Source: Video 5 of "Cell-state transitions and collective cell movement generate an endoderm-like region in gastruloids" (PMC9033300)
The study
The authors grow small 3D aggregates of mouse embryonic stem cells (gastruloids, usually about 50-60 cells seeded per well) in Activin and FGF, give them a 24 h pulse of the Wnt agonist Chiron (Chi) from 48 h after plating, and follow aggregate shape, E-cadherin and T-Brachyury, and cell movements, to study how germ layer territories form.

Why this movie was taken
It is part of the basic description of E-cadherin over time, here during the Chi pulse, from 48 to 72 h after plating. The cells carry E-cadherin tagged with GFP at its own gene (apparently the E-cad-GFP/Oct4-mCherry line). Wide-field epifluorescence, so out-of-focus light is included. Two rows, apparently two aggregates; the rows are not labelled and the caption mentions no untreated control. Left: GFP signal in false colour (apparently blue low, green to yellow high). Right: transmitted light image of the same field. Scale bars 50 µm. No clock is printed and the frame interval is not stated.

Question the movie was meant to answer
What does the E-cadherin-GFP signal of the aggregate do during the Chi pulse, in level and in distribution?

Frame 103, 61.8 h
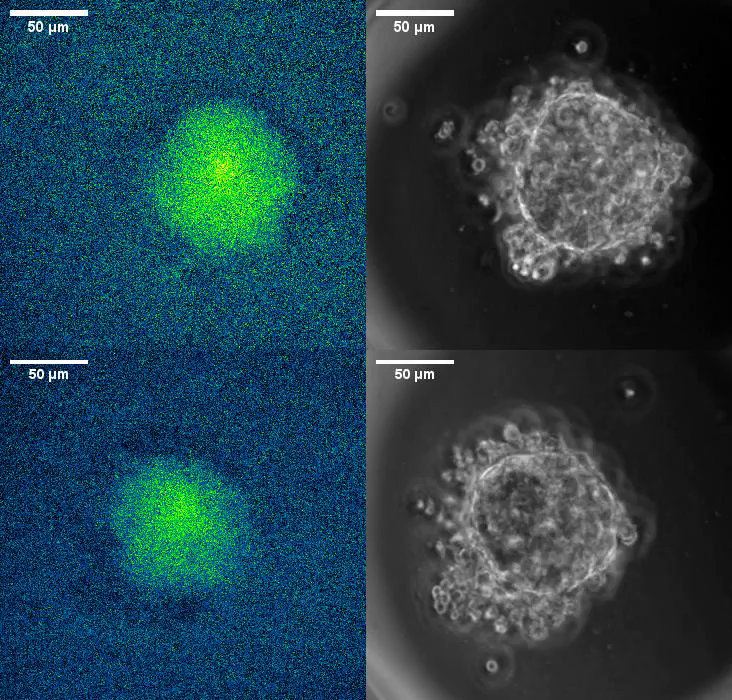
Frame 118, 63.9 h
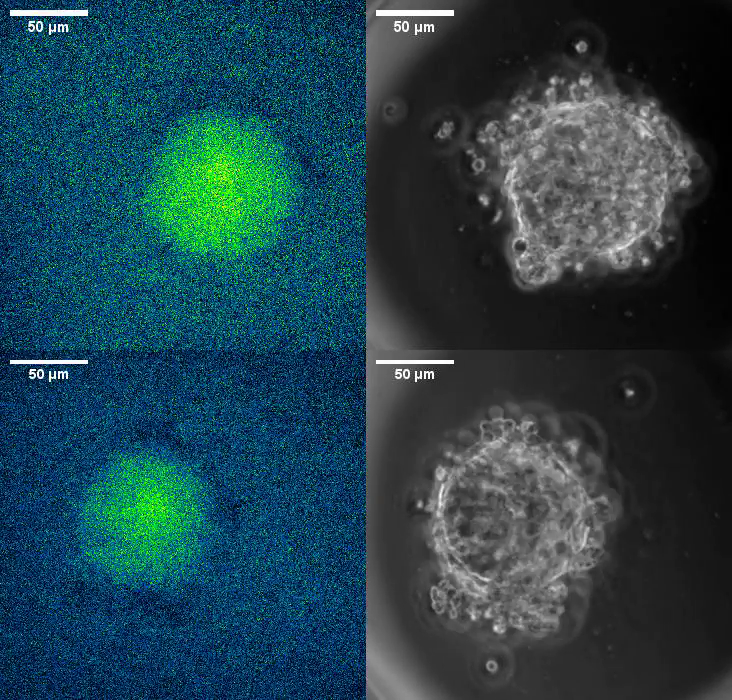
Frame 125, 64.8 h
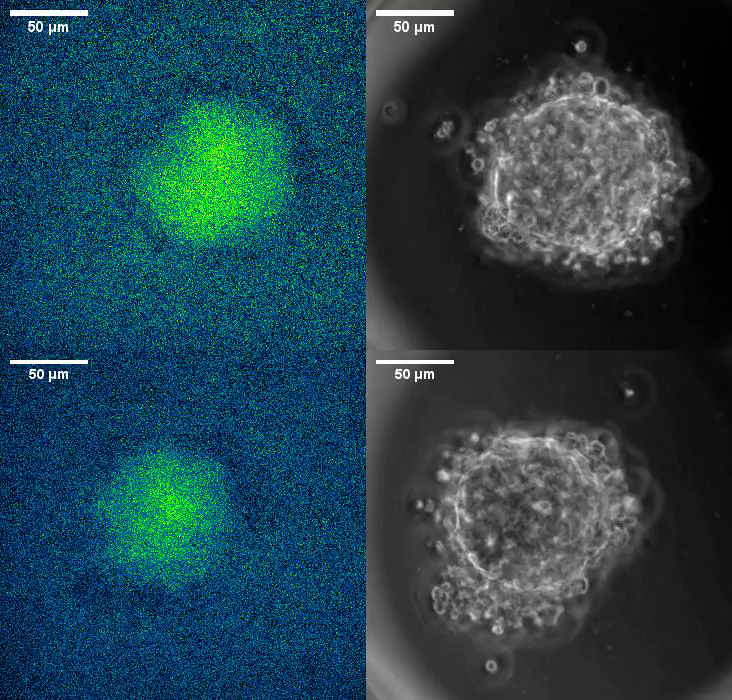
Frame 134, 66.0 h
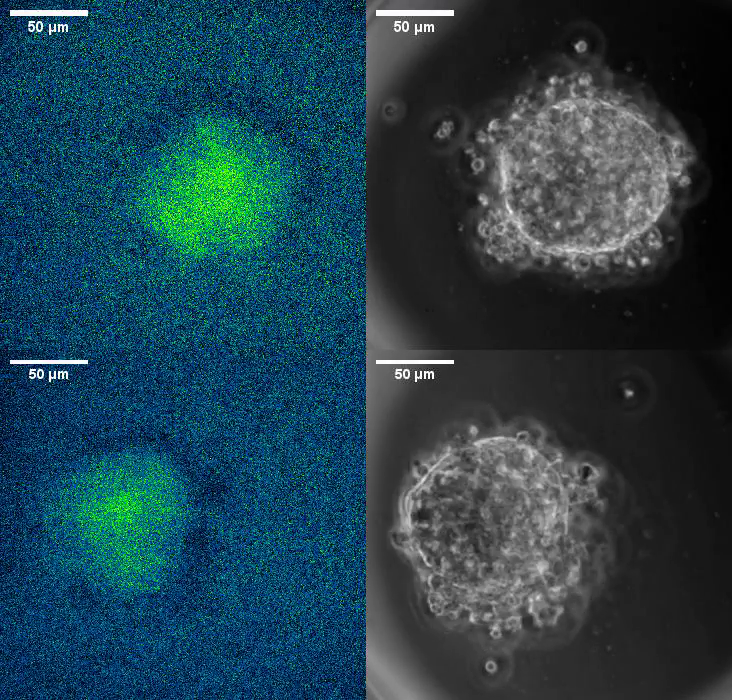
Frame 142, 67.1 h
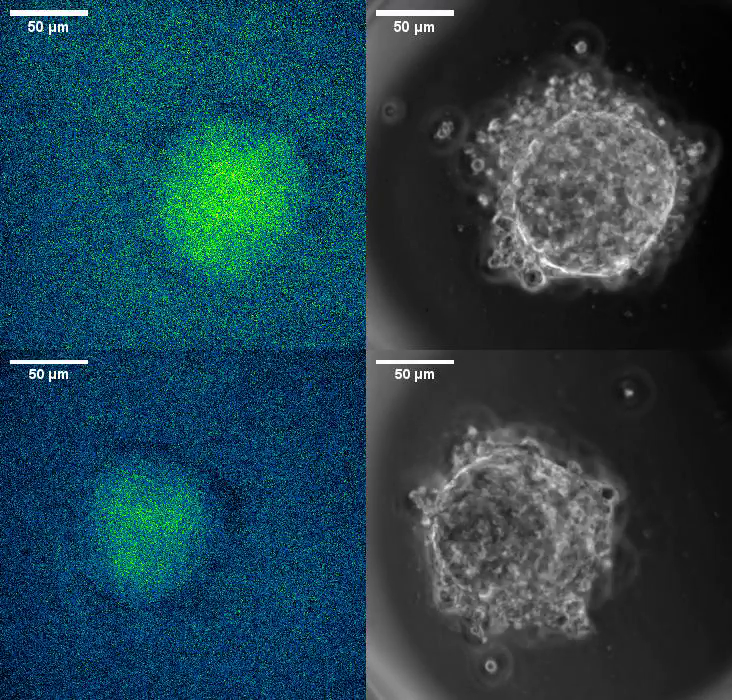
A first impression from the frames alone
E-cadherin is held or slightly raised for about 14-15 h of Chi, then falls in both aggregates at nearly the same time. Seen: summed GFP holds or rises until about 62-63 h. It then falls over the next 9 h to roughly half its peak in both aggregates, while the cell-free background stays level. Established: Chi stabilises beta-catenin within hours, and mesendodermal commitment lowers E-cadherin in other systems. Inference: a delay this long fits a transcriptional or fate-dependent programme better than a direct effect of GSK3 inhibition on junctions. Cumulative bleaching alone would be expected to lower the signal from the first frames unless early synthesis outpaced it. Opacity rising with growth, focus, or normal ageing of the aggregates could also contribute. There are only two aggregates and no untreated control.

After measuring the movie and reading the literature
E-cadherin stays up, then falls during Wnt pulse
In two stem-cell aggregates given a Wnt-activating drug, the signal of the adhesion protein E-cadherin held for about 14-15 hours and then fell by roughly 35-50% in nine hours, a course the source paper already plots next to an undrugged control that stays flat.

Cells that become mesoderm give up E-cadherin contacts. This movie shows when the signal of tagged E-cadherin drops in gastruloids during a 24 h Wnt pulse.

Several tests that the proposed cause needs cannot be run on these files: an untreated E-cadherin movie, a shifted pulse, a change in exposure, Cdh1 transcript, and T-Bra with E-cadherin in one living aggregate. The cause is therefore untested.

The time course is real in 2 of 2 aggregates. Background-subtracted GFP summed over the core rises 21% and 27% to 61-63 h and then falls 35% and 47% by 70-72 h. The bend lies at 62.0-63.5 h for every disc size and for both colour scalings. Part of the first reader's wording needs narrowing: brightness per pixel never rises, and the core centre is already 8% down at 61-63 h. Only the sum rises, as the bright area grows.

Optical causes look minor but are not closed. Background is level, and one dim frame shows that a loss of light would be seen. Early trends extrapolated forward miss the late values by a wide margin, although new synthesis could have hidden bleaching until it stopped. Aggregates displace fluorescent medium, but the halo deepens far less than the core dims.

The source paper already holds the result. Fig 1E plots 7 pulsed aggregates that hold to about 55 h, sag to 60 h and then drop, and 7 unpulsed ones that stay flat. The text calls this a decay triggered by Chi. Two cautions: the control is one replicate, and its points are spaced about 40 min apart while pulsed points are much denser, so equal light dose is not shown. The pulsed population also starts to sag earlier than these two aggregates, so 14-15 h is not a general delay.

Is the delay a fate programme? In the one T-Bra aggregate of Video 4, signal starts up at about 56 h, some 6 h before the E-cadherin bend here. But at 72 h about 70% of cells carry both proteins, and E-cad remains widespread in T-Bra tissue. T-Bra onset thus does not clear E-cadherin promptly, and slow turnover after synthesis stops would fit as well. In 2D colonies, keeping E-cadherin in place blocks Brachyury, which suggests the reverse order; in other gastruloids Cdh1 falls as the T pole forms.

Verdict: confirmed, Chi-dependent on the paper's own control, and already plotted there. The early rise in the sum is the only unplotted part, and it is probably growth.

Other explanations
1. Bleaching (about 10% as main cause). For: slight early fall in the mean; Chi- aggregates in Fig 1E were plotted about every 40 min against the much denser Chi+ points, so the control may have had less light, and it is 1 replicate. Against: pre-61.5 h trends extrapolated to 71 h give 67-75 (row 1, r 20-60 px) against 44-54 measured, and 63-80 against 28-46 in row 2. This test cannot exclude synthesis masking bleaching until synthesis stops. Chi+ means level off after about 75 h.
2. Displaced or dimming medium (under 10% as main cause; may add to amplitude). For: cores before T-Bra are about half as bright as the medium, and medium near the aggregate dims from 133 to 86 in Video 4, starting at about 59 h. Against: far background is level here; the halo deepens by about 6 units in row 1 and not clearly in row 2, against mean losses of 22 and 24.
3. Opacity or focus (about 10%). For: row 1 bright-field core grey falls 118 to 111. Against: row 2 107 to 103 without clear trend; sharpness steady; T-Bra-GFP rises over the same hours; Chi- flat.
4. Ageing without Chi (about 5%): against, flat Chi- traces.
5. Fast direct effect of Chi on junctions (about 5%): against, the half-day lag; not directly tested.

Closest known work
PMC9033300 (source, opened): same mean-intensity course with control. Left as new: only the early rise of the summed signal and the remark on the lag.
PMC4171571 (opened, passages read): mouse ES cells in Activin+Chi lose membrane E-cadherin in an EMT; when CsA keeps E-cadherin in place there is no effective Brachyury. Same association, 2D fixed cells, and suggests the opposite order.
PMC11607688 (opened, passages read): in gastruloids Cdh1 falls and Cdh2 rises as the T pole forms by 48 h, before external Wnt. Transcript level, earlier, other protocol.
PMC13120680 (opened, passages read): E- to N-cadherin switch in human cells depends on signalling; other species.
PMC4302915 (opened, passages read): Activin/Chi aggregates, E-cadherin with Sox17; no time course in those passages.
PMC4987683 (opened): no match for E-cadherin or Cdh1.

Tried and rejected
Lamp drift: background level; the dim frame was excluded. Lookup-table error: raw luminance gives the same breaks. Bleaching extrapolation: misses late values, but does not exclude masked bleaching. Field-wide minimum for medium exclusion landed mostly on image borders and was not used. Bright-field masks were crude and take in shed cells late, so were not used as denominator. Video 3 spot readings were too rough. The repeat test in a check missed the repeated frames; checks found them. T-Bra core alone fitted to 72 h is unstable (break 53.75 h, limits 50.2-63.0); the ratio to medium was used, and the medium itself dims from about 59 h.

